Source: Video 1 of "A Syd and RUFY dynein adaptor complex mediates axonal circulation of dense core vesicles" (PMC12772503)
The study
The authors ask how molecular motors are recruited to neuropeptide-containing dense core vesicles (DCVs) in Drosophila neurons, using proximity proteomics, binding assays and live imaging of mutants.

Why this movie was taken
It compares DCV movement between genotypes. Live confocal imaging of the A7 peripheral nerve in fillet-dissected third-instar larvae; motor neurons express ILP2-GFP (OK6-Gal4 driver), a cargo inside DCVs, shown in white. Six stacked strips, top to bottom: control; Rab2 null; syd[z4]/Df (strong loss of function of the motor adaptor Syd); Dhc-KD (motor neuron RNAi of dynein heavy chain); Khc-KD (motor neuron RNAi of kinesin-1 heavy chain); unc-104[P350/O3.1] (null/hypomorph, kinesin-3). Left is retrograde (Ret, toward the cell body), right is anterograde (Ant, toward the terminals). The first frame is pre-bleach; the flanks are then photobleached, sparing a central region about 10 µm wide. Frames are about 0.21 s apart; the clock ends at 105.414 s. Scale bar 10 µm.

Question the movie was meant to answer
How do the number, direction, speed and immobile fraction of DCVs in the axons compare between these genotypes?

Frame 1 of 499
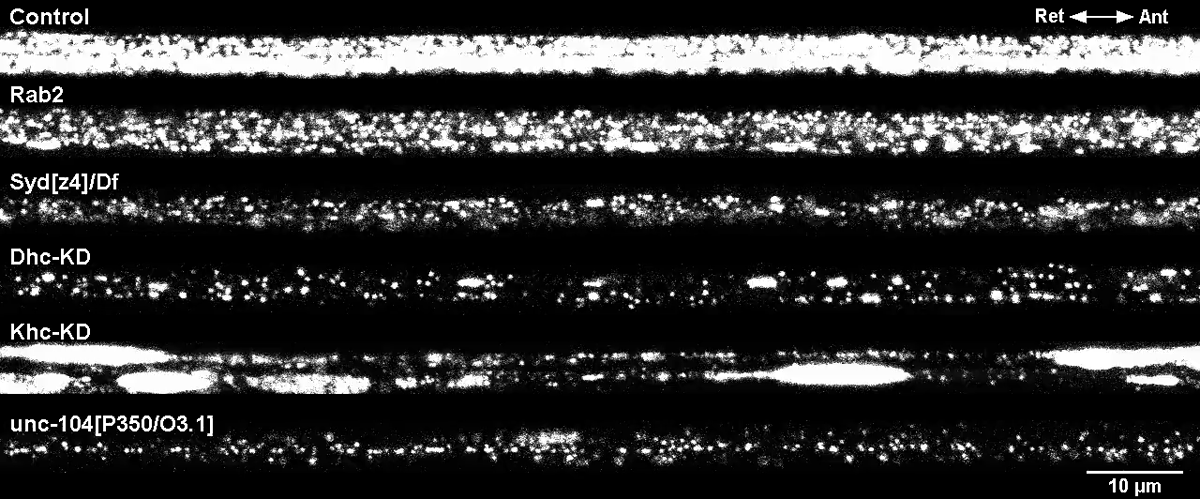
Motor neuron axons in this nerve carry neuropeptide vesicles over the long distance between cell bodies in the ventral nerve cord and muscle terminals. DCVs bud from the Golgi and travel on microtubules whose plus ends point toward the terminals. From other work, kinesin-3 (Unc-104) is the main anterograde DCV motor, kinesin-1 (Khc) also drives anterograde traffic, and dynein carries vesicles back. Many DCVs circulate between soma and terminals rather than making one trip. Rab2, on the vesicle, and the adaptor Syd are being tested as links to these motors.

Before bleaching, the ILP2-GFP cargo shows how many DCVs each axon bundle holds. Control axons are so packed that vesicles merge into near-continuous signal. Rab2 null axons still hold many DCVs, some in enlarged or clustered spots. Syd mutant axons hold fewer and dimmer ones, Dhc-KD axons have sparse puncta with scattered clumps, and unc-104 axons contain mostly small, scattered puncta, consistent with poor export from the soma. Khc-KD axons have massive cargo-filled swellings, probably traffic jams, separated by thin stretches with few DCVs.

Density alone cannot separate moving from stalled vesicles. Bleaching the flanks will make DCVs leaving the spared centre or entering the darkened axon individually traceable.

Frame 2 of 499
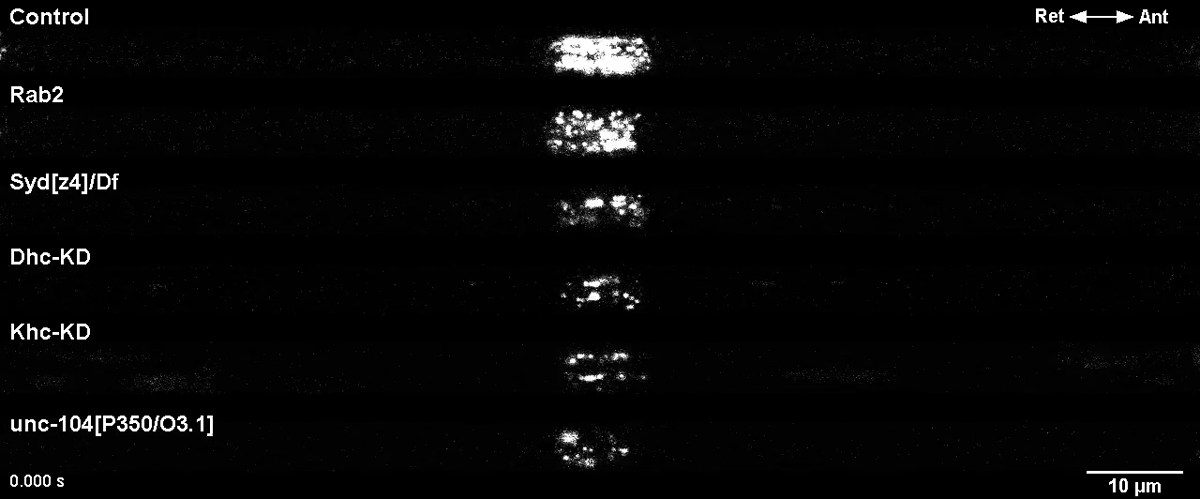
The vesicles in the flanks are still in the axons; only their ILP2-GFP has been bleached. Because this cargo is sealed in the DCV lumen, it should not refill by diffusion through the cytoplasm. New signal in the dark stretches should therefore mean that a motor has carried an unbleached vesicle in, either from the spared segment or from axon beyond the bleached zone. A little signal at the soma-side edge of the control axons may be the first anterograde arrivals, but one frame cannot show direction.

At time zero the spared segments keep the earlier ranking: DCVs crowd the control and Rab2 null axons, and the other four genotypes hold fewer. The Khc-KD swellings retain a faint haze, probably because so much cargo is packed there that bleaching was incomplete. The Khc-KD spared window holds two rows of puncta between swellings, so it samples vesicles outside the largest jams. No mobility difference can be read yet.

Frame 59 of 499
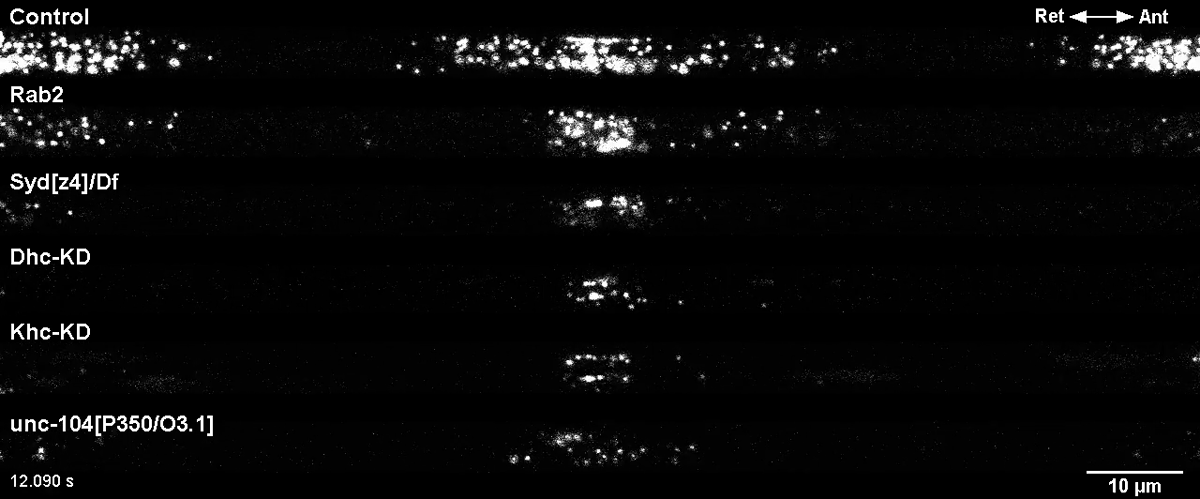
Control motors are clearing DCVs from the spared segment in both directions and refilling both outer edges of the bleached axon. The anterograde leaders run at roughly 1.5–2 µm/s and the retrograde leaders at about 1.4, confirming the early soma-side signal as anterograde arrivals.

Rab2 null vesicles show a lopsided defect. Anterograde leaders keep nearly control speed, though fewer run. One faint punctum leaves toward the soma at about 1.6 µm/s, so dynein can still run fast, but few dim vesicles enter from the terminal side and most of the spared pool stays put. Without Rab2, DCVs probably engage dynein less often.

Syd and Dhc-KD axons release only a few anterograde vesicles and show no retrograde exit. The leading Dhc-KD vesicle alternates runs near 1.5 µm/s with a stop of over 2 s, averaging about 1. Losing dynein thus leaves DCVs largely stalled rather than all running forward, perhaps because opposing motors depend on each other. Khc-KD vesicles mostly stay, with a few creeping out at about 0.5 µm/s, while a dim one enters from the soma side near 1.5. unc-104 vesicles leave the spared segment both ways at about 0.3–0.8 µm/s and arrive from the soma side at about 1, so losing kinesin-3 does not immobilize most of them; kinesin-1 probably drives anterograde runs.

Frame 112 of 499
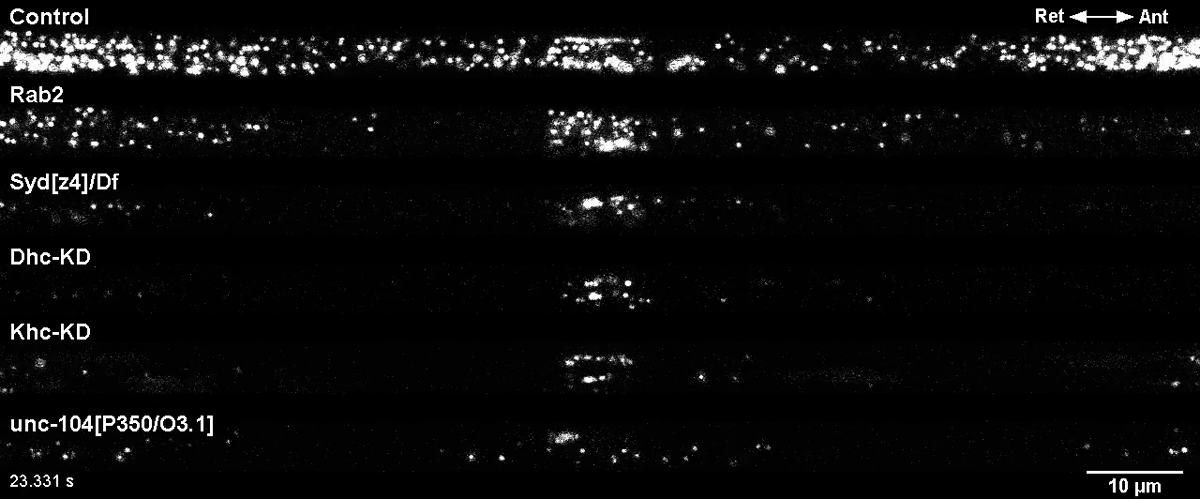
Control motors have now closed the bleached gaps: anterograde arrivals from the soma side meet retrograde vesicles leaving the spared segment, and vesicles also mix on the terminal side. The control spared zone has thinned, but a row along the axon edge stays, so even wild-type axons probably hold some captured DCVs.

Rab2 null leaders entering from the soma side run at roughly 1.5–1.8 µm/s, so the anterograde vesicles that move have competent motors. Retrograde traffic is scarce: one more faint punctum leaves the spared pool toward the soma at about 0.8 µm/s, and a few dim ones enter from the terminals. Rab2 probably helps a vesicle recruit active motors, dynein especially.

One Syd mutant DCV travels fairly steadily at about 1.3 µm/s, so Syd loss chiefly cuts how many vesicles run. A Dhc-KD vesicle advances near 1 µm/s with stops, and another enters from the soma side at 1.6, while most stay put. A bright Khc-KD vesicle averages 0.7 µm/s as dimmer ones enter near 1.4. unc-104 vesicles keep leaving the spared segment at about 0.65 µm/s anterograde and 0.4 retrograde, but one entering from the terminals runs retrogradely at 1.0–1.8, so dynein is not slow on every vesicle that lacks normal kinesin-3.

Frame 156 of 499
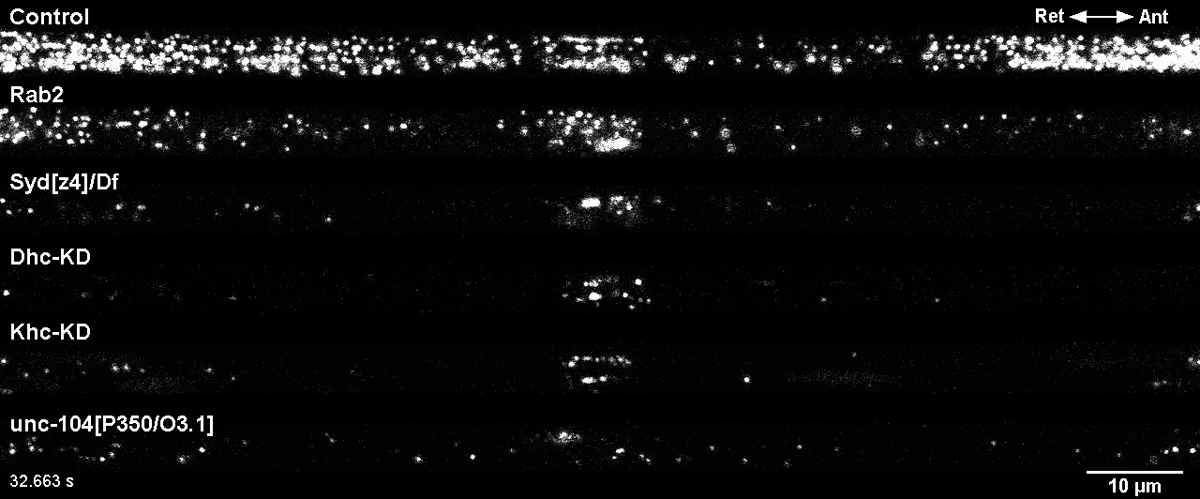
Control motors keep replacing the bleached population from both ends: crowded anterograde vesicles have almost reached the spared segment, while the dense retrograde wave advances more slowly from the terminals. The row along the axon edge persists.

Rab2 null arrivals still travel anterogradely at about 1.6 µm/s, and the leaders are just reaching the spared segment. Its pool has thinned, but a clump stays. Dim vesicles trickle in from the terminals at up to about 1.1 µm/s, and a pair of bright DCVs creeps out of the pool toward the soma, so the retrograde deficit is one of number and often of speed. The Syd leader still advances at 1.3 µm/s, with a few others behind it. In Dhc-KD, two vesicles that left the spared segment move anterogradely at about 0.8 and 1.1 µm/s beside an unchanged static cluster; the leading one then stops dead.

One dim Khc-KD vesicle covers about 1.2 µm/s, probably on kinesin-3, while the brighter one runs and then stalls. In unc-104, vesicles entering from either side reach roughly 1 µm/s, although retrograde vesicles leaving the spared segment manage only 0.3–0.6. Residual motors can therefore drive fast runs; what is lost may be mainly consistent engagement.

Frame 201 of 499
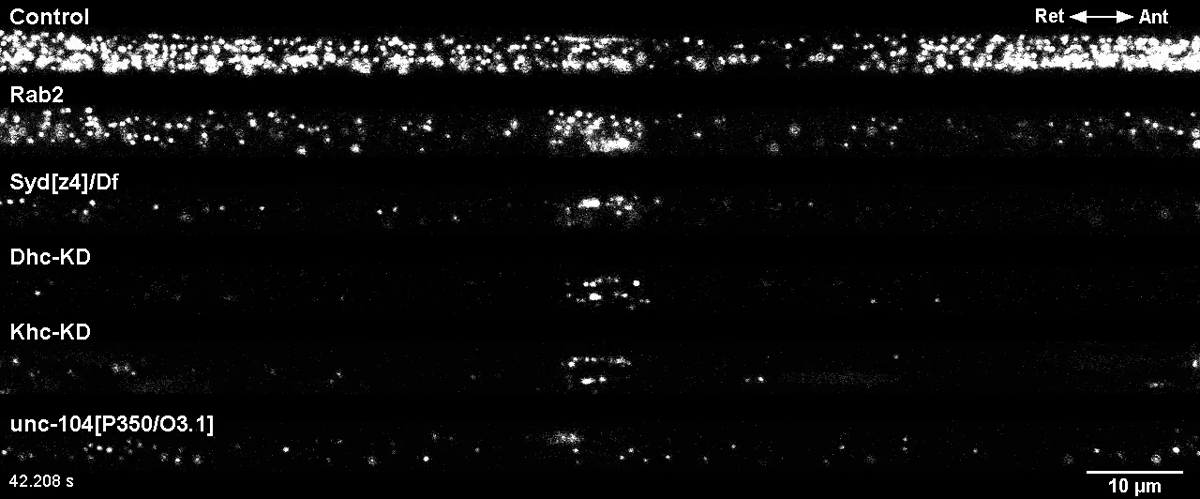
Control motors have now made the soma-side axon continuous with the spared segment. From the terminal side, the dense retrograde wave advances at about 0.4–0.8 µm/s, leaving only a sparse gap.

Rab2 null axons keep delivering anterograde vesicles, including enlarged puncta at roughly 1.8 µm/s, so these cargoes are not too big to haul. Their spared clump persists. Several dim vesicles run retrogradely from the terminal side at about 1.1–1.4 µm/s, so dynein works on some of them, while the bright pair leaving the spared pool toward the soma only creeps at about 0.2.

In the Syd mutant, one DCV overtakes another, and the pair and their leader travel anterogradely at about 1.3–1.6 µm/s, near control speed. A few dim vesicles go the other way: hazy ones enter from the terminals at about 0.5–1 µm/s, and one beyond the spared segment reverses and heads for the soma near 1.1. Motor stepping survives both ways, but few vesicles use it. Dhc-KD vesicles move intermittently: one runs at about 0.8 µm/s then stops, another stays parked. Two Khc-KD vesicles that had come to rest together stay about 8 s before the brighter one leaves. An unc-104 DCV from the terminal side runs retrogradely at about 1.1 µm/s, so dynein can work well without normal kinesin-3.

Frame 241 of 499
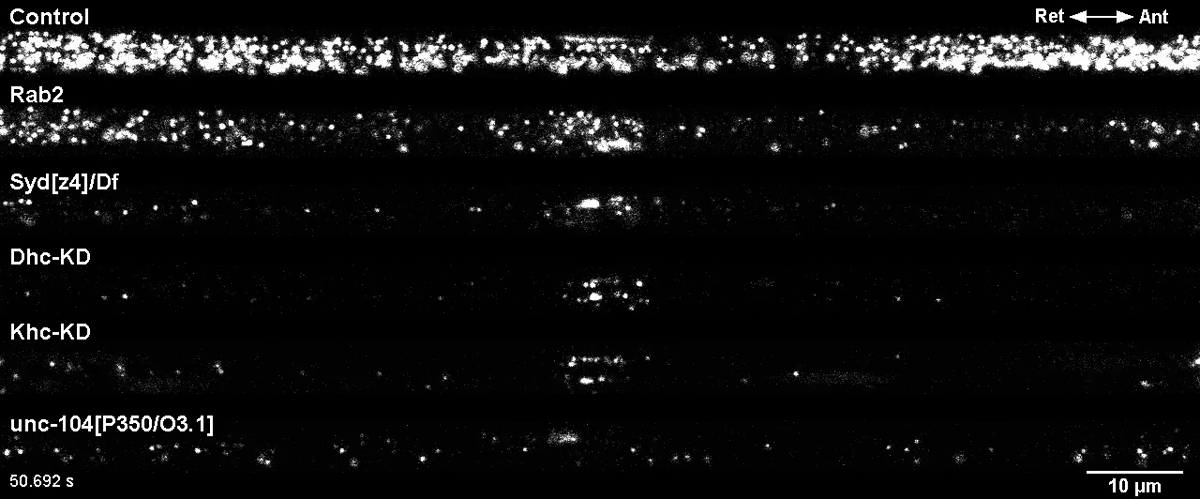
Control vesicles are still filling the terminal-side gap, though it stays thinner than the soma side: the dense retrograde front advances at roughly 0.7 µm/s, and the row along the axon edge remains.

In the mutants, the motors on individual vesicles probably decide which ones move. A Syd mutant DCV runs anterogradely at about 1.2 µm/s past another that stays put throughout; one vesicle may carry active motors and the other not, although the two could lie in different axons of the nerve. A dim Syd vesicle still runs toward the soma at 1.2. Dhc-KD vesicles enter from the soma side at about 1.1 and 1.7 µm/s, all anterograde. Rab2 null axons move one enlarged punctum forward at about 0.7–0.9 µm/s while another stays parked, and a dozen or so vesicles now travel in from the terminals at 0.5–0.9, so retrograde transport is reduced rather than absent.

In Khc-KD, the vesicle that left its resting partner runs about 3–4 µm and stalls as it reaches the next bleached swelling, where crowded cargo may obstruct it. Another leaves the spared segment, goes 2 µm and parks; others cover 1.3 µm/s from the soma side. unc-104 vesicles still move both ways at 0.8–0.9 µm/s.

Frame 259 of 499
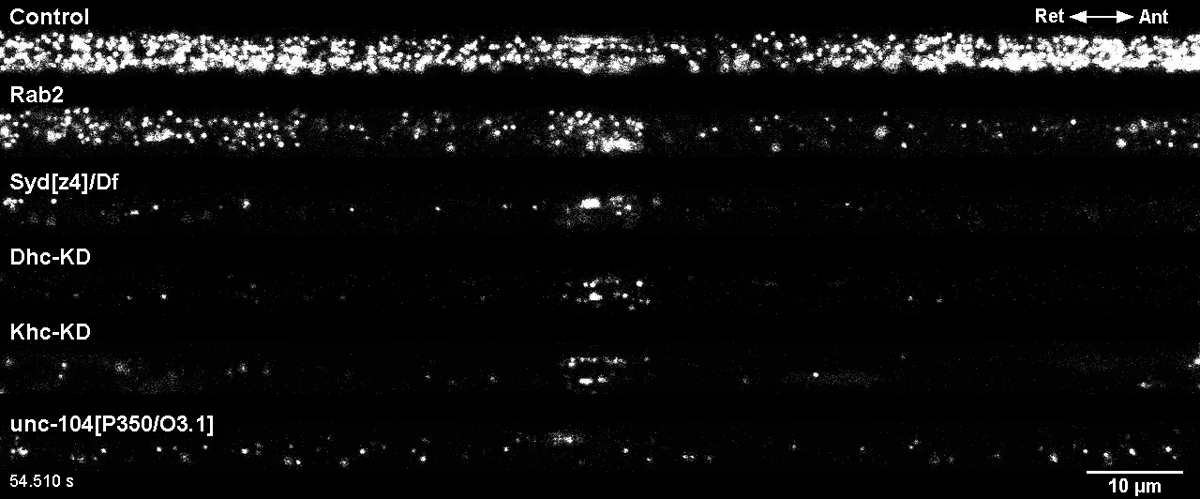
The contrast between mutants still lies in which vesicles stay engaged with motors. In control axons, traffic from both sides leaves only a narrow, still populated gap just terminal-side of the spared segment, where the captured row persists.

A Syd mutant DCV runs anterogradely at about 1.4 µm/s while the one just behind it does not move. A dimmer vesicle catches up with a third, nearly parked one at about 0.9 µm/s, again pointing to vesicle-by-vesicle motor engagement. Three Dhc-KD vesicles advance at about 0.7–1.0 µm/s, yet the spared cluster hardly changes.

Rab2 null motors haul a large clump, probably several DCVs, anterogradely at about 1.1 µm/s. Beyond the spared segment, one enlarged punctum has slowed to 0.4 µm/s and another remains parked.

The bright Khc-KD vesicle pauses, then resumes at roughly 0.8 µm/s, while another covers 1.3 µm/s. An unc-104 vesicle moves anterogradely at 0.7 µm/s past stationary neighbours, so some DCVs do stall there.

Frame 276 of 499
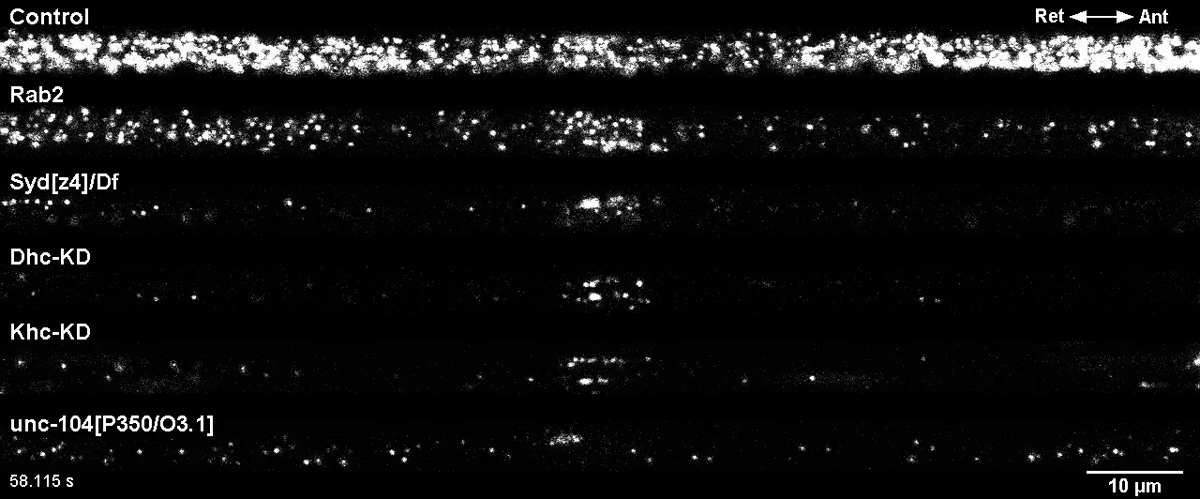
The motors on single vesicles still set the pace. In the Dhc-KD axon, a dim DCV runs anterogradely at about 1.8 µm/s and nearly catches one doing 0.8, while the spared cluster barely changes. Dynein depletion therefore leaves fast kinesin runs possible, but few vesicles use them.

The Rab2 null clump in the spared segment now breaks up, and some of it passes the terminal-side edge at under 1 µm/s, so part of that long-resident pool can still move. A second clump is hauled toward it at about 1.5 µm/s. Beyond, two enlarged puncta that had run together part in opposite directions, the retrograde one at about 0.5 µm/s, while another stays parked.

Syd mutant DCVs crowded at the soma-side edge spread into a spaced row, its leader averaging only 0.4 µm/s. Another vesicle covers 1.2 µm/s, so Syd loss probably impairs sustained runs as well as starts.

The bright Khc-KD vesicle stalls again within the bleached swelling, then begins to back up, while others make about 1 µm/s. unc-104 DCVs move retrogradely at about 0.6–1.3 µm/s. Control traffic thins the remaining gap further.

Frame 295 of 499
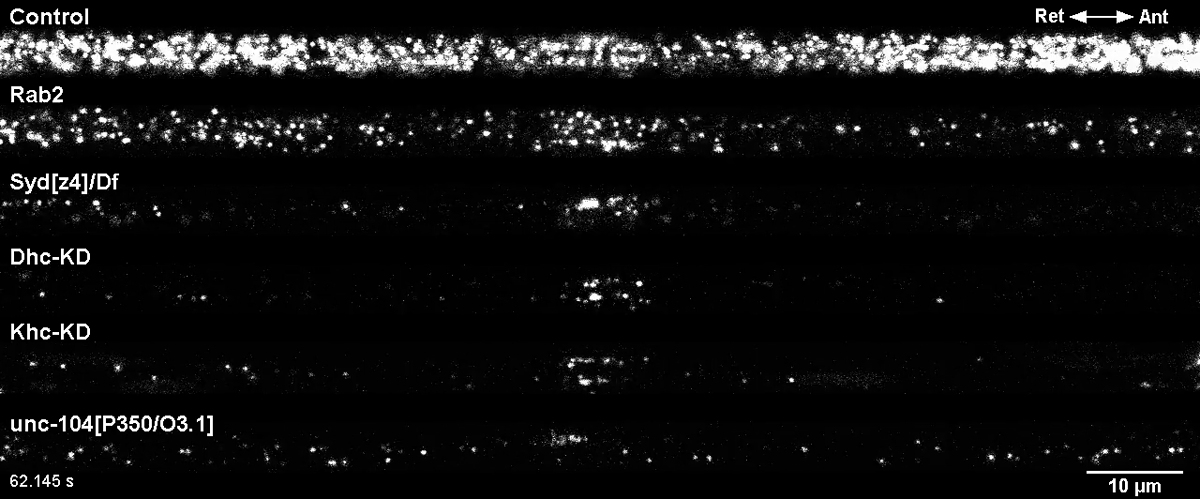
Motors on a single vesicle can change which way they pull. The bright Khc-KD DCV that kept stalling on its anterograde course now backs up steadily toward the soma for about 2 µm, at roughly 0.55 µm/s. Its stalls were therefore probably not anchoring; dynein may take over when anterograde pull lapses. Another Khc-KD vesicle still runs forward at about 1.4 µm/s.

In the Syd mutant, a dim DCV barely moves until a brighter one, travelling at about 1.5 µm/s, draws level; then it speeds up and ends slightly ahead. The match may be coincidental, but the dim vesicle's late start fits irregular motor engagement.

Rab2 null vesicles run anterogradely at about 1.7 µm/s behind others slowing from 1.3, so followers bunch up, and the clump entering the spared segment averages about 0.9. One Dhc-KD vesicle closes on a parked one, while the spared cluster stays put. The unc-104 spared cluster also remains, as does one parked DCV beyond it. Control traffic continues both ways around its captured row.

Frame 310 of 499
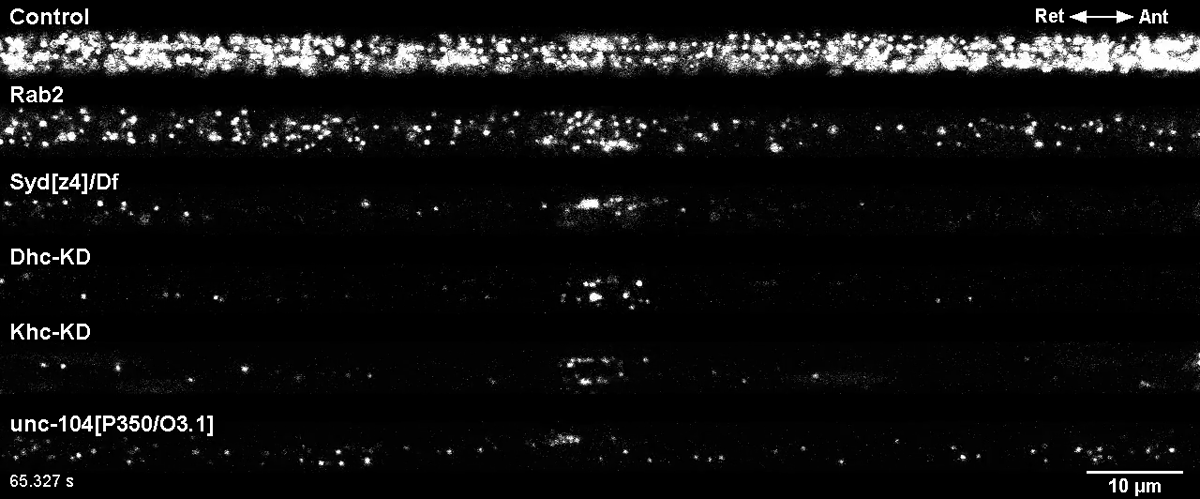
Motor activity varies independently on neighbouring vesicles. In the Syd mutant, the dim DCV that sped up when a brighter one drew level now pulls away at about 2.1 µm/s, while the brighter slows to 0.65. A third, ahead of both, covers 1.1. The two vesicles are thus not travelling as a unit, and even with little Syd the motors can reach top speed, so sustained engagement looks like the weak step.

In Dhc-KD, one vesicle leaves a parked one behind at about 1.0 µm/s, probably the newcomer passing it, and another runs at 1.4; the spared cluster is unchanged.

A bright Khc-KD vesicle, probably the one that had backed up, starts slowly and then heads forward, averaging 0.8 µm/s, so reversal was not a final commitment. Another runs up to a parked DCV and stops with it.

Rab2 null vesicles spread apart, some near 1.5 µm/s, others slow. Two unc-104 DCVs on the terminal side appear to move retrogradely at roughly 0.9. Control axons stay crowded on both sides.

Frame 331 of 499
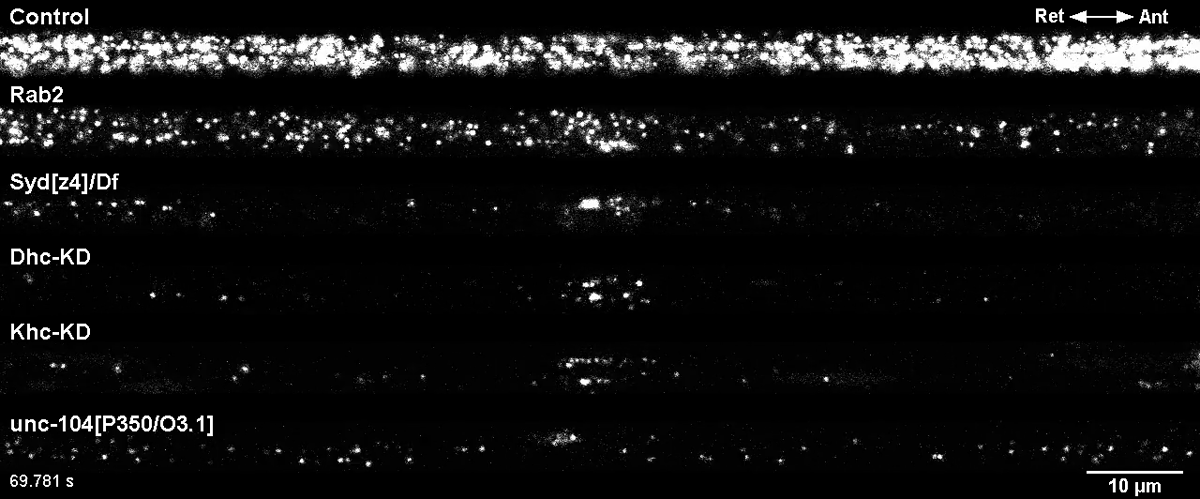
Individual DCVs keep switching their motors on and off. In the Syd mutant, the vesicle that had slowed creeps at about 0.5 µm/s and then re-accelerates to roughly 1.5, while one nearer the soma does the opposite, dropping from about 1.7 to 0.4. With little Syd, a slowdown is therefore reversible, which fits weak sustained engagement better than loss of the motor.

A dim Dhc-KD DCV runs anterogradely at a steady 1.7 µm/s or so, passing two parked vesicles, and a newcomer follows at 1.6. Kinesin can thus sustain fast runs despite dynein depletion, yet the spared cluster still barely changes.

One Khc-KD vesicle catches up with a parked DCV at about 1.1 µm/s, and another, well beyond the spared segment, turns back toward the soma. Rab2 null vesicles still run forward at roughly 1.6 while an enlarged one stays parked, and a bright group from the terminals has worked its way inward, mostly at 0.5–1 µm/s, so Rab2 loss slows and thins the dynein-driven stream without stopping it. Two unc-104 DCVs apparently step retrogradely, pause, then resume. Control axons stay crowded.

